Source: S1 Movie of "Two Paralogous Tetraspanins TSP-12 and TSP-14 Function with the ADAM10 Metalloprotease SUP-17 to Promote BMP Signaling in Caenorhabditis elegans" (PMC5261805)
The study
The authors work in C. elegans on two related tetraspanins (small proteins with four transmembrane segments), TSP-12 and TSP-14, and on the ADAM10-type metalloprotease SUP-17. They make and combine mutants and ask what these proteins do in BMP-like (Sma/Mab) signalling and in development.

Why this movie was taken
It records embryonic development in a single mutant, tsp-12(ok239), a deletion allele treated as null, with tsp-14 not mutated. A companion movie films embryos lacking both genes. Imaging is transmitted-light DIC, in greyscale, with no fluorescent marker. There is one panel, with the genotype printed at top right and a clock in minutes at bottom right, running from 0 to 768 min. Filming was at room temperature. The caption says one frame per minute, 769 frames. No scale bar is visible in the first and last frames, and no pixel size or embryo orientation is given.

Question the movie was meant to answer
How does an embryo lacking only tsp-12 develop over the filmed period, and does its development look normal or abnormal at any stage?

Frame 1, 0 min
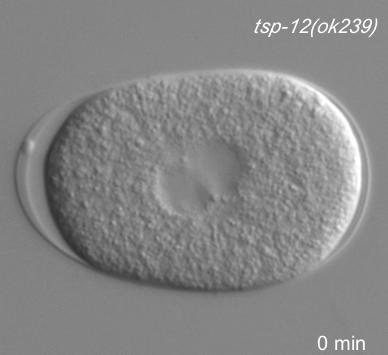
The system is a single *C. elegans* zygote, one large cell packed with yolk granules inside a stiff eggshell. After fertilisation, sperm-derived centrosomes and PAR proteins set the anterior-posterior axis. The maternal and paternal pronuclei then meet, and dynein pulling on microtubules centres them and turns the centrosome pair onto the long axis. In wild type an unequal first division follows, then lineage-specific cleavages, gastrulation, epidermal enclosure, elongation and hatching. This embryo lacks TSP-12, a tetraspanin, a class of membrane protein that organises partners such as ADAM10-type proteases (here SUP-17). Its relative TSP-14 is intact, so the movie asks whether development can proceed without TSP-12 alone.

The zygote is now between pronuclear meeting and first mitosis: two smooth, granule-free pronuclei press together near the cell centre, with a thin boundary still between them, so their envelopes have probably not yet broken down. That boundary runs obliquely across the cell. Because centrosomes normally sit at its ends, rotation is probably unfinished, though DIC does not resolve them here. No cleavage furrow has formed. A small body in the fluid-filled gap at one end may be a polar body, which would hint at the anterior, but the coming division will be a better guide. Fertilisation and pronuclear migration have evidently succeeded, and nothing looks abnormal yet.

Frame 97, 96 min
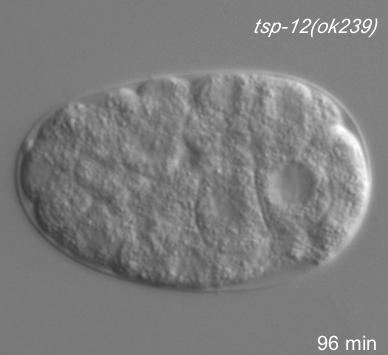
The embryo has run through its early, lineage-specific cleavages and has probably begun gastrulation. The zygote's clear spindle region lies along the long axis by 2 min, and division is complete by 6 min, leaving a larger AB on the side suspected to be anterior, beside a smaller P1. At 16 min AB's nucleus is losing its smooth outline while P1's stays round, so AB leads into mitosis. In wild type, PAR polarity sets both this size difference and the delay.

By 22 min ABa, ABp, EMS and P2 form the usual rhombus, with ABp marking dorsal and EMS ventral. After the AB cells divide, EMS splits at about 38 min into an anterior MS and a posterior E, and P2 follows by 44 min, probably giving C and P3. Further rounds yield ever smaller cells, without visible growth.

E probably divides near 56 min. Two cells with large clear nuclei, probably Ea and Ep, lie ventrally toward the posterior at 76-80 min; from 84 to 96 min their nuclei move inward and smaller cells come to lie beneath them. In other work, Ea and Ep internalise ventrally at the 26-cell stage (PMC3583717), which this fits, although one focal plane could mislead. Polarity and division order look normal without TSP-12.

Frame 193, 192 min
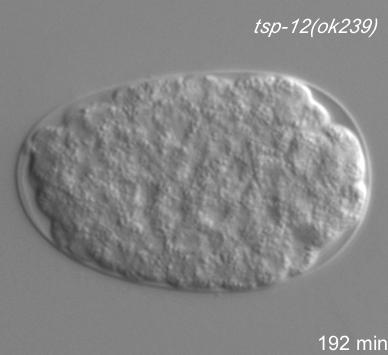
The embryo is in its main proliferative phase, multiplying cells without growing while gastrulation probably continues. The two large nuclei thought to be Ea and Ep lose their outlines by 100 min, as if these internalised cells divide. Many separate nuclei are distinct at 112 min; by 192 min the cells are much smaller and packed several deep, so DIC no longer resolves most boundaries. Clear nuclei lying inside a row of smaller ventral cells by 128 min could be E daughters or later arrivals; one focal plane cannot prove lineage. In other work, mesoderm, germline and ectodermal cells follow the endoderm in from the ventral side (PMC3583717), with apical actomyosin contracting while neighbours close over them.

Surface cells stay rounded, and shallow gaps beneath the eggshell shift from the anterior to the posterior part of the originally dorsal side. From about 128 to 190 min the internal texture also drifts slowly toward that side, so the embryo may be rolling about its long axis, which would leave dorsal and ventral uncertain. Epidermal enclosure is not yet evident.

Without TSP-12, proliferation shows no arrest and cells remain cohesive. Tetraspanins can support Notch signalling, but fate errors would be invisible here until morphogenesis tests them.

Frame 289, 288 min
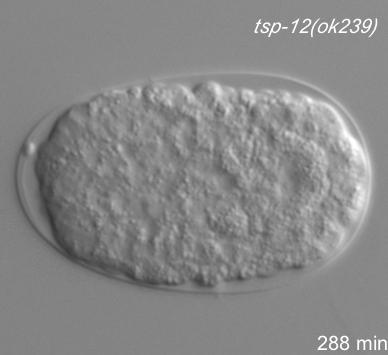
The embryo is moving from bulk proliferation into sorting its cells into tissues and the first organ rudiments, while staying ovoid. Internal texture, uniformly granular at 208–224 min, becomes regional. By 272 min a large, smooth-centred domain with a granule-rich rim lies deep in the posterior half, and at 288 min a granular arc still outlines it. This is probably part of the E-derived intestine, which keeps yolk and starts making gut granules; the smooth centre could be a large nucleus or the granule-poor apical side of several cells. In other work, the 16-cell gut primordium polarises around a central midline, the future lumen (PMC8245128). DIC cannot confirm the lineage. If so, the endoderm has been internalised, supporting the earlier ingression reading.

The surface cells pack more tightly: the deep notch near the posterior end at 192 min shallows, and the anterior outline smooths as the cell mass draws back from that pole, leaving a fluid gap. Adhesion and cortical tension probably drive this compaction. Small rounded cells still bulge from one long side at 288 min, the side that was dorsal at the four-cell stage, though the embryo may since have rolled. Neither a closing epidermal sheet nor elongation is evident.

Without TSP-12, late gastrulation shows no clear defect; enclosure will be the stricter test.

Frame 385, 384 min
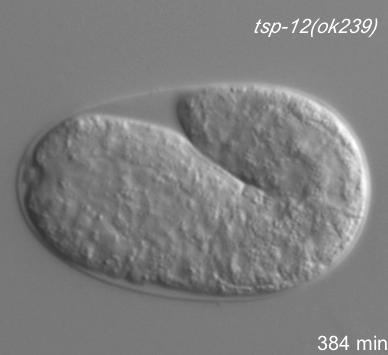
The embryo has begun to lengthen into a worm, and its epidermis has probably sealed. Loose rounded surface cells give way to a smoother outline by about 306 min, a notch forms on that side by 312 min, and it deepens into a cleft by 352 min. The tail then grows forward along the head-trunk, its tip passing mid-egg before 384 min, roughly 1.5-fold.

This fold is normally ventral, yet the presumed endoderm went in on the opposite long side, so the embryo has probably rolled about its long axis in between. The bulging cells were then probably ventral neuroblasts.

In other work, ventral epidermal cells crawl over these neuroblasts using actin protrusions and join through cadherin junctions. Rho kinase and myosin, mainly in the seam cells, then squeeze circumferential actin, narrowing and lengthening the body. DIC does not resolve the sealing, but no cells spill out as tension rises, so epidermal integrity survives without TSP-12.

Between 382 and 384 min the tail, until then advancing steadily, slips back by about 5% of the egg's length. Elongation does not run backwards so abruptly, so this may be a first muscle twitch.

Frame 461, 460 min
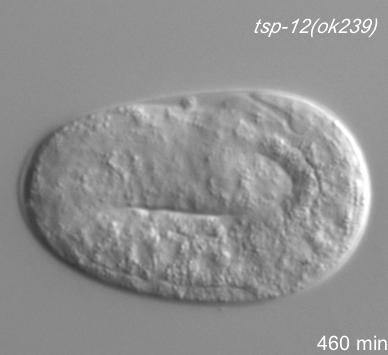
The embryo has elongated to about two-fold, and its body-wall muscles are contracting from the start of this interval. The tail lurches rather than glides: it lies further back at 386 min, is well forward by 392 min, drops back by about 14% of the egg's length by 394 min as the dorsal body wall creases, and has regained it all by 396 min. Lost length would not return so fast, so muscles are bending or sliding the worm. In other work, muscle activity begins after the 1.7–1.8-fold stage (PMC11189629), so its onset looks about normal here. Net lengthening continues, because the tail reaches the anterior pole by about 412–416 min.

At 434–436 min the tail tip lies well back from the head, which bends sharply, yet it is forward again by 438 min. Between 454 and 456 min the whole body turns, and granule-rich tissue that filled the tail limb now lies along the opposite limb. By 460 min curved boundaries overlap near one bend, perhaps with growth past two-fold, though one focal plane cannot give its length.

Embryos with inactive muscle fail to elongate beyond two-fold (PMC13072950), because muscle pulling through hemidesmosomes drives further epidermal remodelling. Visible movement suggests that TSP-12 is not needed to build working muscle, and the epidermis withstands the strain without rupture.

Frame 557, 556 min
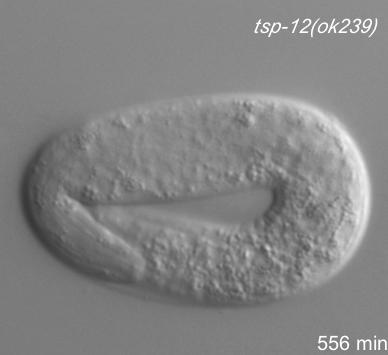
The embryo has probably gone well past two-fold, towards three-fold, and is now turning and sliding vigorously inside the eggshell. In many views its body lies as a loop around a fluid-filled central gap. The granule-rich stretch, almost certainly the intestine, lies along one limb at 490 min, the opposite limb at 492 min and the first again at 494 min. Growth cannot relocate a whole organ like this, so body-wall muscle must be moving the animal. In other work, early embryonic movement is dominated by flips between dorsal and ventral coils, several per minute (PMC9448323), and these swaps are probably such flips caught two minutes apart. The egg poles therefore no longer mark head and tail.

By 556 min a smooth, tapered body end with fine lengthwise lines folds back over the granular limb. A long granule-poor stretch seems to separate it from the gut, which with its blunt tip suggests the head, with pharynx or muscle giving the lines, but DIC leaves the tail possible. This overlap indicates more length than one plane can show.

In other work, muscle tension remodels epidermal junctions and actin to carry elongation beyond two-fold. That coupling appears to work without TSP-12: there is no stall, paralysis or rupture.

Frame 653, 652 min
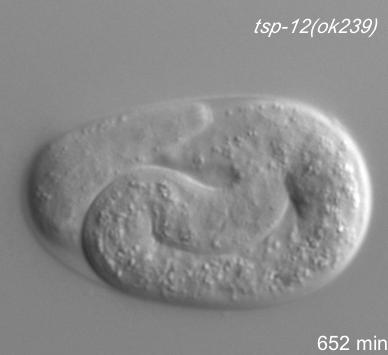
The embryo has probably reached the three-fold, "pretzel" stage, with a longer, thinner body that must coil to fit inside the eggshell. It first keeps sliding around its loop: the intestine switches limbs between 556 and 560 min, is back at 588 min and across again by 600 min, reversals that muscle can produce but growth cannot. A gut-filled fold already occupies the central gap at 580–584 min, tight spirals appear from 608 min, and by 652 min narrow limbs form an S-shaped coil beside a smooth, blunt end, probably the head.

Elongation and repositioning both contribute, and one focal plane cannot separate them, but the narrower limbs suggest real lengthening. In other work, epidermal cells secrete the first cuticle around this stage, which holds the worm shape as actin bundles disassemble. The crisp body outline fits this but does not prove it.

Gut granules look dense at 650 min and sparser at 652 min, a change too quick for yolk use, so it mostly reflects a different optical section. A small round body floats in the central fluid at 642 min. Without TSP-12, late elongation and movement continue without rupture or obvious deformity; hatching remains untested.

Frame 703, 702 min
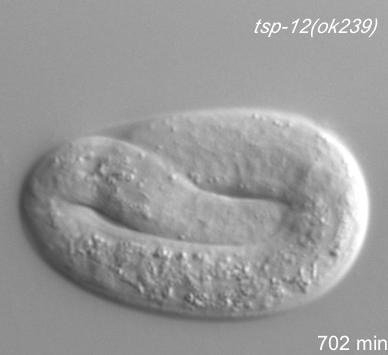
The embryo remains at the coiled, three-fold stage inside its eggshell, and its body-wall muscles keep repositioning it. It recoils between almost every pair of views: the coil seen at 668 min has opened into a simple loop by 674 min and forms again by 676 min, so the likeness of those two coils is a return, not a rest. The granule-rich intestine lies along one side of the egg at 684 min and the opposite side by 686 min. In other work, late embryos add rhythmic pauses to their movement (PMC9448323); views two minutes apart cannot show these.

Fine lengthwise lines follow the outer bend at 668–676 min, probably muscle bands or cuticle ridges. At 692 min a blunt, granule-poor end carries similar lines along its core, probably the head with its pharynx. Faint creases across the bent body at 684 min would fit a cuticle compressed on its inner side, though DIC cannot identify the layer.

A slender worm reaches the egg from 682 min and lies along it by 690 min, probably a larva hatched from a neighbouring egg. This embryo has not hatched: it is still enclosed at 702 min. Without TSP-12, shape and muscle activity hold up, with no visible deformity or paralysis.

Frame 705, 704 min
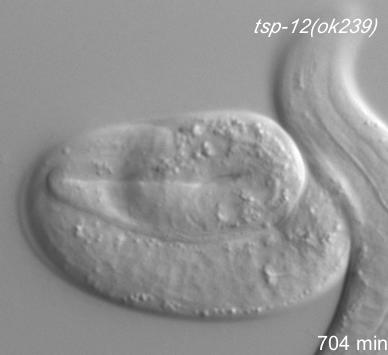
The embryo is still inside its eggshell and actively recoiling. In two minutes the granule-rich intestine, which lay along one long side, gives way there to a smoother limb and reappears in a bend on the opposite side. A narrow, rounded body fold or end now reaches toward the far pole. Only body-wall muscle works this fast, so contractility persists without TSP-12, although some of the change could be the egg being rolled.

A larva now lies against the egg, probably the one seen at 694 min. It is unlikely to be this embryo, whose whole coil is still enclosed. The egg's rounded end flattens obliquely along the larva's flank, and the egg looks shorter, so the larva is probably pushing on it. In other work, the shell softens shortly before hatching through enzymes thought to come from the embryo. This yielding could be an early sign, but outside pressure alone might explain it. The embryo shows no rupture.

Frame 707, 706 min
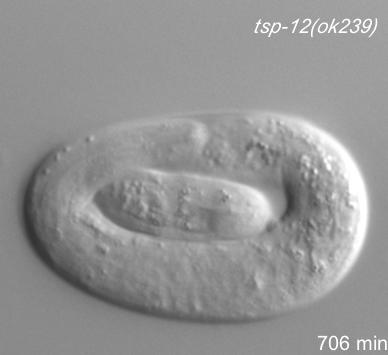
The eggshell is still closed and springy, and the embryo keeps recoiling inside it. The neighbouring larva has left the field, and the end of the egg it was pressing on has returned to a smooth, full ellipse. The flattening was therefore mostly outside pressure, which weakens my suggestion that it signalled shell softening before hatching. Some softening remains possible, since the enclosed embryo and fluid could push a flexible shell back out.

Within these two minutes, the body has opened into a broad outer loop around a rounded inner fold or end, with a fluid gap where overlapping folds lay before. The granule-rich intestine now follows the bend at the formerly dented end. Body-wall muscle probably drives much of this, but release of the squeeze would also let the coil relax, so the two cannot be separated here. The embryo lacking TSP-12 comes through the compression without visible rupture or leakage, and remains unhatched.

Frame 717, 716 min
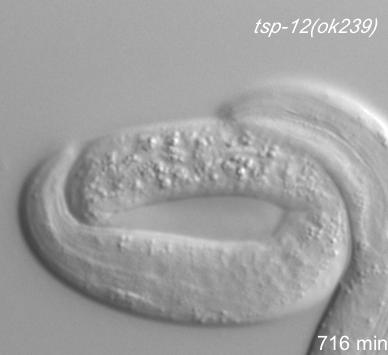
The embryo is still in its shell and still recoiling, and it now shows signs of a finished gut. At 708 min, and again at 712–714 min, a fine line runs along the middle of the granule-rich limb and follows its bends, wavy where the limb is compressed. This is probably the intestinal lumen, where apical surfaces of polarised gut cells meet, and it strengthens the identification of this limb as intestine. Lumen formation therefore seems not to need TSP-12.

The intestine lies along one long side at 708 min and the opposite side by 712 min, so body-wall muscle remains active. By 716 min a slender, tapering body end with lengthwise lines curves around one pole; muscle bands or cuticle ridges could give the lines, and DIC does not settle whether it is head or tail.

A larva returns repeatedly and at 716 min wraps the other pole, which yields again, so that shape change says little about hatching. A shell line still bridges a body fold at 714 min, and nothing protrudes at 716 min.

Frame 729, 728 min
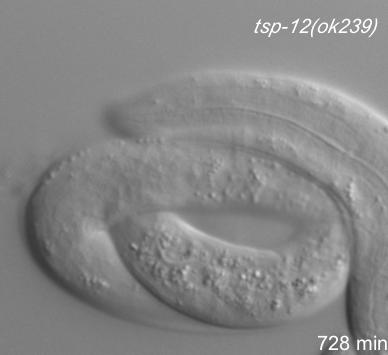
The embryo remains unhatched but strongly active, its body-wall muscles throwing the whole worm into a new coil between almost every pair of views. The granule-rich intestine lies along one long side at 720 min and the other by 722 min. At 724 min the body folds into tight, hairpin-like bends, then opens again by 726 min. Bending this sharply without visible rupture suggests that muscle, epidermis and probably a flexible cuticle are working together without TSP-12.

The presumed gut lumen appears again as a wavy line at 718 and 726 min, likely buckling as the limb bends, which supports a continuous tube. A blunt, lengthwise-lined end at 718 min looks more like head than tail.

The shell line spans gaps between folds at 724 min and still encloses the coil at 728 min. The egg regains its full ellipse when the larva leaves, so the shell remains elastic. In other work, pharyngeal pumping begins before hatching, but this sampling is too slow to show it.

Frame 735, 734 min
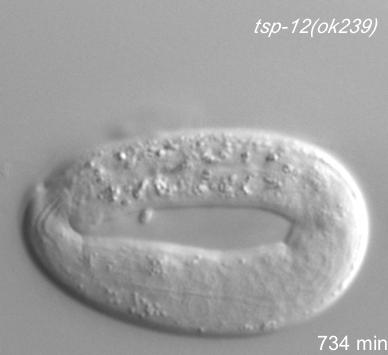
The embryo is still enclosed and still thrashing, and its surface now bends like a jacketed larva rather than soft epidermis. The granule-rich intestine moves from one long side at 728 min to the other by 730 min, swings around the far pole at 732 min, then lies along that second side at 734 min, so muscle drive has not faded. The body wall kinks into sharp inner corners, and nested creases mark the tight bend at one pole at 734 min. This fits a cuticle buckling under compression, strengthening that reading, although shell and cuticle overlap there.

A small bump on the outline beside those creases could be a shell fold or local strain, but nothing protrudes, so I would not call it hatching. A small round body lies in the central gap at 732 min and has shifted by 734 min; similar bodies have floated there since at least 642 min, so this is probably one long-lasting shed cell or polar body carried by the fluid rather than something newly released. The egg keeps its ellipse once the larva leaves. Without TSP-12, no late defect is visible.

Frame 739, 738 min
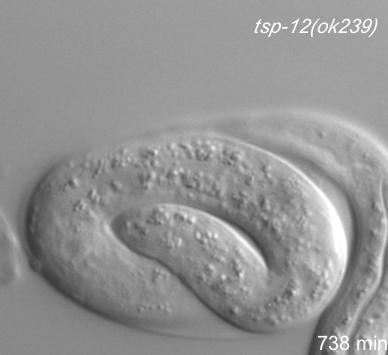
The embryo is still enclosed and recoils completely within each two-minute step, so its body-wall muscles remain strong without TSP-12. By 736 min the open central gap has filled with a granule-rich fold, while a smooth limb with lengthwise lines replaces the intestine along one long side. By 738 min the intestine is back there and can be followed around a hairpin bend into the inner fold. This continuity suggests an unbroken gut tube. The inner fold carries granules almost to its rounded end, so it is probably posterior body or a bend leaving focus rather than the head, where the pharynx would carry few.

The shell stands clear of the body at both poles at 736 min and spans a gap between folds at 738 min, so hatching has not occurred. The small outline bump lies elsewhere in each view, which fits attached debris or a rolling egg better than a fixed weak point. A larva presses on one pole again, and another body edge lies beyond the other, so more than one larva may be present.

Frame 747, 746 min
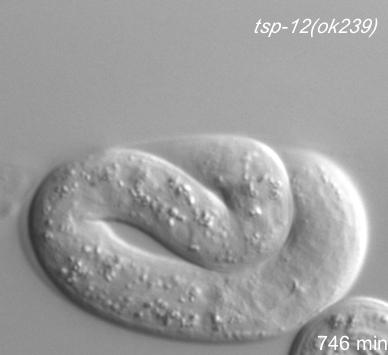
The embryo is still unhatched, and its body-wall muscles put it into a new coil at every two-minute view; they show no weakening, although pauses shorter than that would be missed. At 742 min a slender, granule-poor end with a blunt tip and fine lengthwise lines lies between two limbs. It is probably the head, with pharynx or body-wall muscle giving the lines, though DIC does not resolve a pharyngeal bulb or any pumping.

By 744 min the granule-rich intestine forms most of an outer ring around the inner fold. By 746 min the body has thrown a tight S-bend, and granules can be followed from the inner fold around one pole and along a long side, thinning into a smoother limb at the other pole. That gradient fits gut giving way to another body region, and supports a continuous intestine.

The shell stands off the body at 740–742 min and still bridges a fold at 746 min; the shallow dip in the outline beside that fold could be a flexible shell or defocus, and nothing protrudes. Without TSP-12, late organisation and movement still look normal.

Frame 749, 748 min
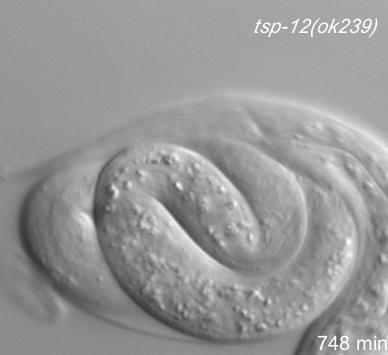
The embryo is still enclosed and has thrown itself into another coil within two minutes, so its body-wall muscles remain strong without TSP-12. The granule-rich intestine, which rounded one pole at 746 min, now makes its hairpin further in, and a smooth, granule-poor part of the body fills that pole. A sharp crease there is probably a body fold under compression, though a body end cannot be excluded. The limb at the other pole, nearly smooth before, now carries granules, consistent with the whole worm sliding around its loop.

In the inner fold, granules run to a tight bend and then give way to a smoother limb, which again suggests gut passing into another body region, perhaps pharynx or tail.

A larva drapes along one flank and around the granule-bearing pole, so its pressure may contribute to the new posture. The shell line still spans the gap beside the smooth pole, and nothing protrudes, so hatching has not begun visibly.

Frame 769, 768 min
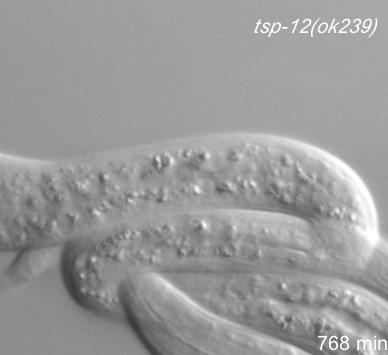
The worm has probably hatched, completing embryogenesis without TSP-12. At 750–752 min larvae wrap and squeeze the egg, which looks shortened at 750 min; by 754 min it is a full ellipse again, and it still confines the coil at 758 min, where it is only dented. At 760 min a blunt, lengthwise-lined end, probably the head, lies against the granule-rich limb, and sharp creases mark the inner bend, consistent with a flexible cuticle. A limb extends past the egg there, but it may be the neighbour's. At 762 min a thin curved line, probably shell, still underlies the coil. A lined limb seems to continue from the coil out past one pole at 764 min and past the other at 766 min, so no single exit point can be named, and by 768 min the ellipse is gone and long bodies lie extended. Overlap with at least one other larva prevents me from tracing this animal end to end or seeing the shell break.

In other work, an astacin protease, HCH-1 (also called NAS-34), is required for normal hatching (PMC4406453), while movement drives escape.

This single embryo shows no obvious defect at any stage. TSP-14 may compensate, which the double mutant tests; subtle defects and postembryonic BMP signalling remain unexamined here.

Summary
A *C. elegans* embryo builds a larva inside its shell: PAR polarity sets unequal divisions, cells internalise and form tissues, and epidermal, then muscle, forces shape the worm. This embryo, lacking TSP-12, starts with two touching pronuclei (0 min). It divides unequally by 6 min, forms the four-cell rhombus by 22 min, and probably internalises its two endoderm cells between 84 and 96 min. Proliferation gives way to compaction and regional tissue texture by 272–288 min. A ventral cleft opens by 312 min and deepens by 352 min, and the tail folds along the head-trunk at 384 min, so the epidermis has probably sealed. The cleft lies opposite the side where endoderm went in, so the embryo probably rolled in its shell. Jerky tail retractions from 384–394 min show that muscle contraction starts before two-fold, which is reached at about 412–416 min. Coiling reaches roughly three-fold by 652 min. At 704 and 734 min it is still enclosed, but the intestine keeps changing position, so muscle remains active. A probable gut lumen is clear from 708 min. Hatching probably occurs between 760 and 768 min, though overlapping larvae hide the shell opening.

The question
This embryo develops without an obvious abnormality at any filmed stage. The movie answers clearly for gross morphology through late embryogenesis, but only partly overall. Tail folding at 384 min and organised, moving coils at 704 and 734 min show that elongation, epidermal integrity and muscle function survive without TSP-12. The extended bodies at 768 min support hatching, but this individual cannot be traced with certainty. One embryo, one focal plane and no wild-type control cannot give penetrance or exclude subtle fate or timing defects. TSP-14 probably compensates: in the companion movie both embryos lacking the two genes stay short, with tissue bulging from one end, and neither forms a long coil by 798 min. Later work reports no overt phenotype in either single mutant but maternal-effect embryonic lethality in the double (PMC8827444). This movie does not measure BMP signalling.

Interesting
1. The shell flattens under a larva at 704 min and regains its ellipse by 706 min. The late shell may be elastic, perhaps aided by internal pressure, as indentation models of the egg assume (PMC7196560). I am confident of the recovery, not its cause. Indenting shells in the last hour before hatching, with and without HCH-1, would test this.

2. The body wall shows sharp inner corners and nested creases at 734 min. A new cuticle may buckle when muscle bends it, with moderate confidence because shell and cuticle overlap. A fluorescent collagen, imaged in wild type and *tsp-12* mutants, would identify the layer.

3. A small round body lies in the central fluid in several views from 642 to 734 min. It could be a shed cell, a polar body or debris; its persistence argues against a late event, but my confidence in any one origin is low. Membrane and histone markers, followed in many embryos of both genotypes, would trace its source and show whether losing TSP-12 changes its frequency.

